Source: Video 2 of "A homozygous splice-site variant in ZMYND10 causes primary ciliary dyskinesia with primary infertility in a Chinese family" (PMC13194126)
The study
The authors examine a 34-year-old woman with a homozygous ZMYND10 splice-site variant (c.511-1G>A) and suspected primary ciliary dyskinesia, an inherited disorder of motile cilia. They compare her airway cells with those of a healthy control, using video microscopy, electron microscopy and protein staining.

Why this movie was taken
It is the healthy-control recording for comparison with the patient's (Supplementary Video 1). A nasal brush biopsy was suspended in Medium 199, and a strip of ciliated epithelium was filmed at room temperature on an upright microscope with a 40x objective. Single greyscale panel, with no fluorescent marker described for this method. Recorded at 50 frames per second; the file has 2000 frames. No clock or scale bar; playback speed is not stated. Analysed ciliated edges were intact and longer than 50 µm.

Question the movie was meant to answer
What motion, if any, do the cilia along the epithelial edge show, and how does it vary over time and along the edge?

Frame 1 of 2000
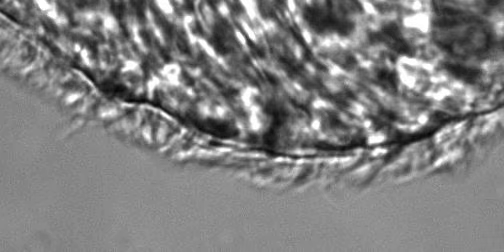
This strip of nasal epithelium presents its apical surface to the medium, where multiciliated cells each carry a dense field of motile cilia, typically a couple of hundred per cell. Inside each cilium, outer and inner dynein arms use ATP to slide neighbouring microtubule doublets of the 9+2 axoneme. Because the doublets are anchored and linked, sliding becomes bending: a fast, extended power stroke, then a curled recovery stroke closer to the surface. In intact airway, neighbouring cilia beat slightly out of phase, forming metachronal waves that drive mucus. ZMYND10 acts in the cytoplasm, helping dynein arms assemble before they enter cilia, so this control shows what cilia presumably equipped with normal arms can do, though room temperature should slow them.

The epithelium looks well preserved: elongated, granular cell bodies lie behind a continuous apical border, and a nearly unbroken ciliary fringe covers it. The cilia differ in posture along the edge, with some lying almost parallel to the surface near the middle while others extend obliquely into the medium on either side. That would fit cilia caught at different beat phases, but uneven orientation, the curved edge or overlapping cilia could look similar. One frame cannot show whether they are beating; repeated, reversible bending would.

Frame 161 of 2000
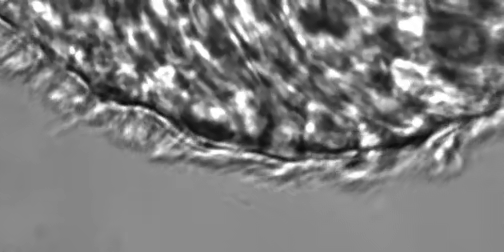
The cilia are actively bending, which answers the question left open by the first frame. On cells at the more strongly changing end of the strip, they switch reversibly between two postures: swept together into a compact bundle along the apical surface, and raised and splayed into the medium, as they are now. They complete a cycle roughly every 36 file frames, or about nine distinct exposures, so about 5.5 beats per second if exposures are 50 per second. The cell bodies and apical border barely shift, so tissue drift cannot explain it. Passive sway in flow is unlikely, since neighbouring cilia hold different postures at the same moment. Dynein-driven doublet sliding, reversing between opposite sides of the axoneme, is the likely cause.

Motion is uneven along the edge. Mid-strip cilia also rise and lower, though less conspicuously, while one slender tuft at the opposite end keeps nearly the same oblique posture, perhaps stiff, stuck or beating toward the viewer. Neither a metachronal wave nor its direction is evident yet.

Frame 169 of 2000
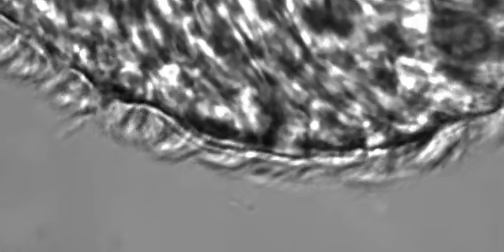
The cilia at the strongly beating end go through one part of their cycle here, in a sequence close enough to follow. They start splayed, with bent tips spread into the medium, straighten into a slanted bundle leaning toward mid-strip, and stay packed close to the surface. Cilia on one cell travelling together fits shared basal-body orientation and hydrodynamic coupling. The straightening hints at a power stroke ending, but without the return I cannot separate it from recovery. The change spans three successive exposures, about 40 ms at the stated recording rate, which is fast enough for an active stroke.

Elsewhere the cilia do different things over the same interval. Mid-strip, they settle into a lower, more even fringe, while toward the opposite end a notch opens between neighbouring tufts, suggesting that adjacent cells are at different phases. The slender tuft there still keeps its oblique angle. The whole strip shifts slightly, perhaps from ciliary thrust or flow, but this cannot account for the larger, local changes in bending. A travelling wave is still not demonstrated.

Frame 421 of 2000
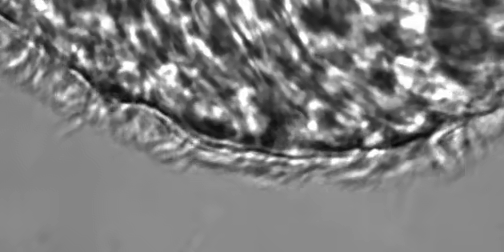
The cilia keep beating along almost the whole strip, with the apical border holding its shape beneath them, so the motors are still cycling rather than stopping after a few strokes. At the strongly beating end, cilia go from a straight, packed bundle to a loosened, rounded tuft, and now show sharp bends close to the cell surface. Such proximal bends would fit a recovery stroke, though widely spaced views of several beats cannot order the phases.

Mid-strip cilia repeatedly rise into a thicker fringe, then return to the low, slanted posture seen now. Peaks and troughs appear at different places along the edge, partly because the groups do not share one rhythm: the strongly beating end makes about 5.5 beats per second, while a group between mid-strip and the slender tuft makes nearly 7. Neighbours with different rates cannot hold a fixed phase lag, so a single wave along the whole strip is unlikely. The slender tuft remains oblique throughout, making a stiff or stuck group more likely.

A free, rod-like particle turns and moves gradually away from mid-strip, suggesting fluid motion. Ciliary flow may contribute, but drift or settling could too.

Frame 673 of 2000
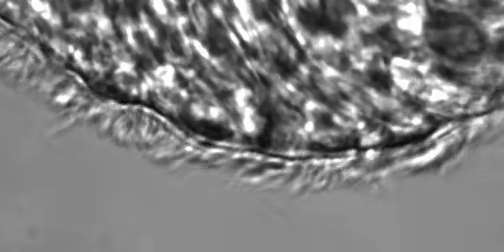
The cilia keep cycling, and those at the strongly beating end now show a phase that fits the power stroke. From their sharp proximal bends they pass to long, nearly straight shafts reaching steeply into the medium, then to a bundle slanted toward mid-strip. Such extension would push the most fluid, though these views may come from different beats. They look similarly flattened in the last three views; sampling near one phase could produce this, so I would not call it a pause.

Mid-strip cilia alternate between a low, slanted layer and a thicker fringe. They now stand as fine, separate shafts beside the flattened bundle, so neighbouring regions still differ in phase. The slender tuft remains oblique.

A second, very faint thread below mid-strip seems to drift toward the slender-tuft end, broadly as the earlier particle did. Its path matches the bundles' lean, which modestly strengthens the case for directed ciliary flow, although background drift remains possible.

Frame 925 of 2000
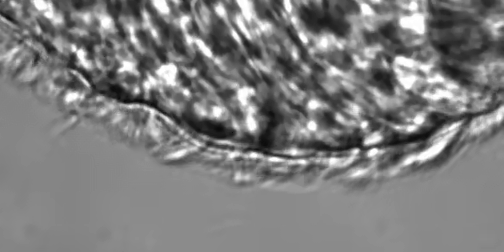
The cilia at the strongly beating end leave their flattened posture and return to it repeatedly, completing about seven beats in this interval at 36 to 40 file frames each. The packed bundle loosens, becomes a rounded, disordered tuft with bent shafts close to the surface, then lengthens into a slanted layer and closes again into a thick bundle leaning toward mid-strip. That order fits recovery bending followed by the extended stroke. The separate views come from different beats, so the three packed postures at the end are one phase caught repeatedly and not a hold.

Mid-strip cilia briefly stand as upright shafts, then lie lower with an even outline. They beat more slowly, nearly 5 times per second against about 5.5 at the strong end, so the two groups drift in and out of phase. The slender tuft stays oblique.

The faint thread keeps drifting toward the slender-tuft end while the strip hardly moves, so tissue or stage motion is not the cause. It also turns gradually, in the sense expected if fluid nearer the cilia moves faster toward that end. This strengthens the case for cilia-driven shear, although settling or background flow could contribute.

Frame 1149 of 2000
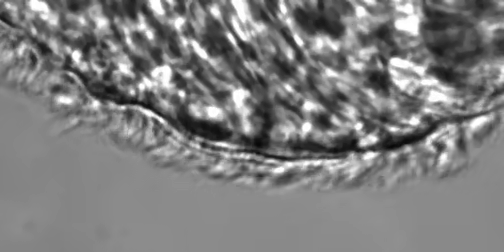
The cilia at the strongly beating end keep cycling through about six beats, each passing through packed, loosened, curled and straightening postures, so the earlier flattened views were one phase of their cycle. The interval opens on a packed bundle; in other views it is a blunt, loosened tuft or a slanted layer, and it is tightly packed again shortly before the close. The shafts now curl irregularly, with gaps between them close to the apical surface. Strong proximal bending suits recovery, when dynein-driven sliding is thought to bend the axoneme from its base. Each beat takes about a sixth of a second to a fifth, so the stroke is quick even though isolated views can make the loosening look gradual.

Mid-strip cilia shift between thicker and lower fringes, now lying as a slanted layer of fine shafts beside the splayed tuft, so the groups are out of phase here. The slender tuft remains oblique.

The drifting thread turns from shallow to steep before it is lost, probably by leaving focus. Its rotation again fits faster fluid near the cilia, although drift or settling could contribute.

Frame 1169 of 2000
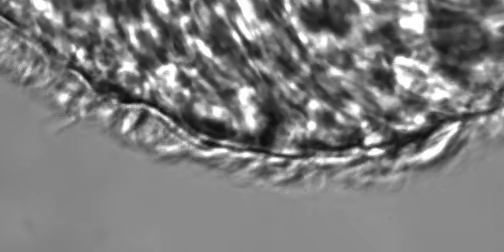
The cilia at the strongly beating end go from curled to swept flat in successive exposures, the clearest sign yet of a power stroke. The irregular curls straighten into long shafts reaching toward mid-strip, then gather from the inner side into a bundle within about 60 ms. That bundle tightens against the apical surface and changes much less over the next two exposures, apart from a slight bowing. The slowing recurs across beats: the packed posture is where this group changes least, so a short dwell of a few hundredths of a second before recovery is likely. A rest after the power stroke is described in other airway cilia.

Neighbouring cilia are not at the same phase: mid-strip they settle into a slanted, layered fringe, while nearer the slender tuft a rounded group separates into upright shafts with a gap between them. The slender tuft stays oblique.

The cell bodies shift slightly toward the strongly beating end, opposite to the presumed stroke. Reaction thrust is possible, but most of the shift comes late in the sweep and after it, so drift is equally likely.

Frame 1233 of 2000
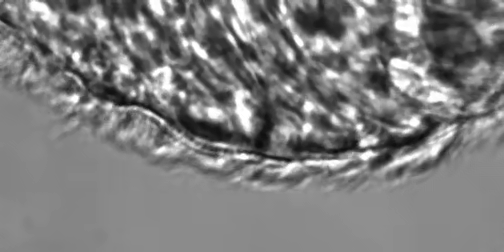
The cilia at the strongly beating end repeat their cycle twice here, the best evidence so far for rhythmic beating. A packed bundle splays into bent shafts, passes through a mixed posture with one curled loop beside a straightening group, and packs again. It then loosens, stands up with sharp bends near the apical surface, and returns to a slanted bundle. The packed returns are about 32 to 36 file frames apart, or eight to nine distinct exposures, giving a little under 6 beats per second at the stated 50 exposures per second. That matches one study of healthy nasal brushings in medium kept at room temperature (6.1 ± 1.6 Hz; PMC8328848), but is about half the rate found in another (near 12 Hz; PMC8305583). The packed posture lasts two or three exposures, so any dwell before recovery is brief.

Mid-strip cilia keep rearranging, ending as slanted shafts, while the slender tuft stays oblique. The cell bodies rock slightly both ways and finish toward the slender-tuft end; because this last shift accompanies packing, it weakens the earlier reaction-thrust idea.

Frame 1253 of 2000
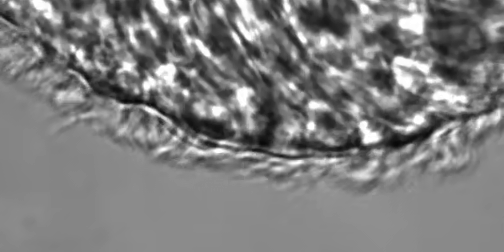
The cilia at the strongly beating end go from the end of a probable power stroke into recovery, this time in closely spaced views. The bundle, slanted toward mid-strip, packs tightest soon after the interval opens, then bows outward and separates into individual shafts. By the end it is a rounded, tangled tuft with sharp bends near the apical surface. Loosening before curling fits sliding that reverses across the axoneme and builds bends from the base. The curled phase comes roughly half a period after tightest packing, about 80 ms later.

Mid-strip cilia rise into a thick fringe while the bundle is still bowed, then lower as a blunt group extends closer to the strongly beating end. This could be a metachronal wave moving against the presumed stroke, an antiplectic pattern reported in other airway epithelia. However, the mid-strip groups have been beating more slowly than the strong end, so their order changes from beat to beat and this sequence may be a passing coincidence. The slender tuft still stays oblique.

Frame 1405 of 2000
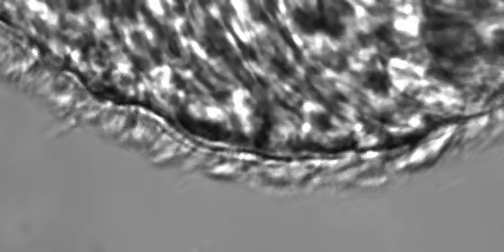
The cilia at the strongly beating end run through their cycle repeatedly, and two postures recur at a regular spacing. A tangled, splayed tuft returns after about 101 file frames, as does a bowed bundle after about 102. Each gap spans three beats, so the period here is about 34 frames, a little under 6 beats per second.

These views seem to run the stroke backwards: splayed, bowed, slanted, then tightly packed, whereas the closely spaced views showed packing, bowing and then splaying. Sampling about three quarters of a beat apart produces that reversal; within each beat the order has not changed.

Mid-strip cilia alternate between a blunt, raised fringe and separate slanted shafts, ending slanted beside the packed bundle. The slender tuft remains oblique. The cell bodies creep toward it across several beat phases, which favours slow drift over reaction thrust.

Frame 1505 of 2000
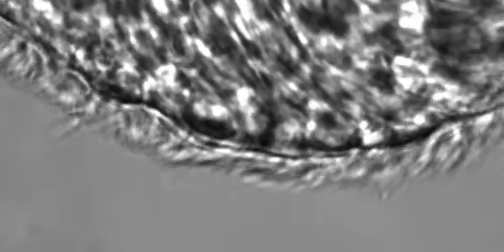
The cilia at the strongly beating end keep cycling, with beats lasting about 36 to 40 file frames, or 5 to 5.5 per second, slightly slower than in the previous interval. Bowed bundles and separate slanted shafts alternate in views about half a beat apart. The bundle then packs tight, and about half a beat later its shafts are strongly arched near the apical surface, repeating the packing-to-curling step seen before. Beats therefore vary modestly in length while their order stays the same.

Cilia near the slender tuft also arch into loops now, while mid-strip cilia lie low and slanted, so neighbouring regions differ in phase. The slender tuft stays oblique.

A small particle, probably the same one throughout, moves unevenly from the strongly beating end toward mid-strip, just beyond the ciliary tips. It advances in a jump and then nearly stops before advancing again, which suggests pumping by separate strokes and adds to the evidence for directed ciliary flow, though background drift could contribute. The cell bodies shift slightly the opposite way, so their earlier creep was not a steady one-way drift.

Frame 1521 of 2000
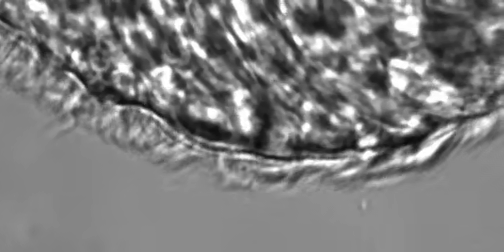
The cilia at the strongly beating end complete a probable power stroke, supplying the half-beat that follows the curling seen last time. Arched shafts straighten almost at once, reach along the slant toward mid-strip, then gather into a tight bundle over the apical surface. Straightening takes only a few file frames and packing fills the rest, about half the tentative beat period. This fits dyneins on one side of the axoneme clearing the recovery bend and sweeping the extended cilium forward.

The free particle barely moves along the edge as straightening begins, advances toward mid-strip during the sweep, then hardly moves relative to the cells. This stroke-linked step is better evidence for cilia-driven flow than the earlier steady drifts, though it is only one stroke. The cell bodies shift the same way, mostly after packing, which again argues against reaction thrust.

Near the slender tuft, loops open into more upright shafts, and a blunt group rises nearer mid-strip, so phases still differ. The tuft stays oblique.

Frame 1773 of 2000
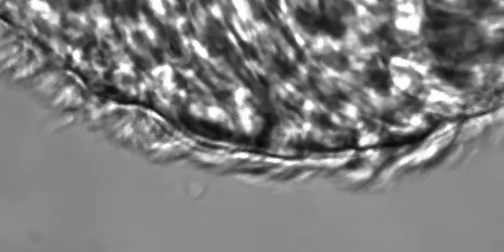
The ciliated edge now appears to be carrying material along itself. The free particle passes from the strongly beating end beyond mid-strip toward the slender tuft, in the direction of the presumed power stroke. It moves in jumps separated by holds or short backward steps, at first roughly once per beat, as expected where an extended stroke pushes fluid forward and a recovery stroke near the surface draws a little back. It follows the curved edge just beyond the ciliary tips while the cell bodies hardly move, and covers the most ground after skirting the mid-strip tips. Such pulsed, sustained transport favours summed thrust from many cilia, although background flow deflected around the tissue could follow a similar curve.

At the strongly beating end, packed cilia bow, splay with sharp bends near the apical surface, straighten into slanted shafts and pack again. Seven beats fit this interval, each lasting about 36 file frames, or 5.6 per second.

Mid-strip cilia alternate between raised and low, slanted postures, and the slender tuft stays oblique.

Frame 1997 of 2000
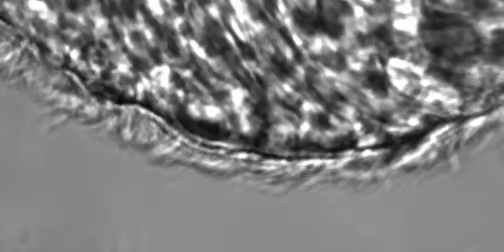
The cilia are still beating along nearly the whole strip as the recording ends, so dynein-driven bending has been sustained throughout. At the strongly beating end, the packed bundle splays into bent shafts, straightens along its slant and gathers again. In the last exposures a disordered tuft is straightening into a slanted bundle, a probable power stroke cut off by the end of the recording. The packed posture recurs after about 149 file frames, which is four beats of about 37 frames. Bundles in these last beats look looser than the one at the start of the interval, so cilia in the group may be keeping time less exactly, or the focus has shifted. Mid-strip cilia form loops early on, then lie as slanted shafts, out of phase with their neighbours. The slender tuft stays oblique.

The free particle keeps heading toward the slender-tuft end, but it now leaves the edge, moving outward into the medium and fading, probably out of focus. Ciliary flow separating from the curving tissue could carry it outward, although settling or background flow remains possible. Overall, this edge shows repeated beating, with groups of cilia keeping their own rates; a travelling metachronal wave remains unproven.

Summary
Multiciliated nasal cells use dynein-driven microtubule sliding to bend their cilia; neighbouring cells' strokes together can move fluid along the apical surface. Here the cilia bend repeatedly from first to last view, over 2000 file frames (500 distinct exposures, each repeated four times; about 10 s at 50 per second). At the strongly beating end, cilia pack toward mid-strip, bow, curl near their bases, straighten and pack again, probably power stroke then recovery; closely spaced views up to frames 1169, 1253 and 1521 show this order. Each beat there lasts about 36 file frames, 0.18 s, or 5.6 Hz, through about 55 beats. The cilia change least while packed, which suggests a short dwell. Other groups keep their own rates, from about 4.3 to 4.8 Hz mid-strip to nearly 7 Hz between mid-strip and the slender tuft. Between about frames 1440 and 1997, a free particle travels in pulses toward the slender-tuft end, then leaves the edge. The apical border stays intact with only small tissue shifts, so cilia are bending rather than being carried.

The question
The movie largely answers the question. It shows sustained, reversible beating along nearly the whole edge: at the strongly beating end, cilia are packed at frame 1169, arched at 1505 and straightening again at 1997. Timing there is regular, with modest beat-to-beat variation and no lasting stop; bundles look looser late on. Motion varies locally: groups differ in rate and so drift in and out of phase, and a slender tuft near the opposite end stays oblique in every view. Similar patches of differing frequency occur in zebrafish nose (PMC9940908). No single metachronal wave can run along the whole edge with a fixed lag; shorter waves within a group remain possible. Absolute rates depend on the stated 50 exposures per second. In the companion patient recording, the ciliary fringe changes no more between exposures than the cell bodies, and no comparable beat is detected.

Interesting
1. The slender tuft keeps its oblique posture amid beating neighbours (frames 1–1997). It could be stiff, damaged or mucus-bound, or beat toward the viewer. I am confident of the posture, not the cause. Focal stacks at higher frame rate, then electron microscopy of the same cell, could separate these.

2. The particle advances in jumps about one beat apart, holding or slipping back between them (frames 1469–1600), then continues past mid-strip and leaves the edge (to 1997). Pulsed ciliary pumping is likely; flow separating from the curved tissue is a guess. Tracking many beads, with beating reversibly stopped as a control, would separate it from background flow.

3. Within the mid-strip group beating at about 4.8 Hz, the beat arrives progressively later toward the strongly beating end, against the presumed power stroke; the group beyond the strongly beating one shows the same, but the strongly beating group itself shows little lag. This could be a short antiplectic wave, but bent shafts returning in recovery could look alike, so confidence is low. Tracking individual cilia bases at higher frame rate would tell.

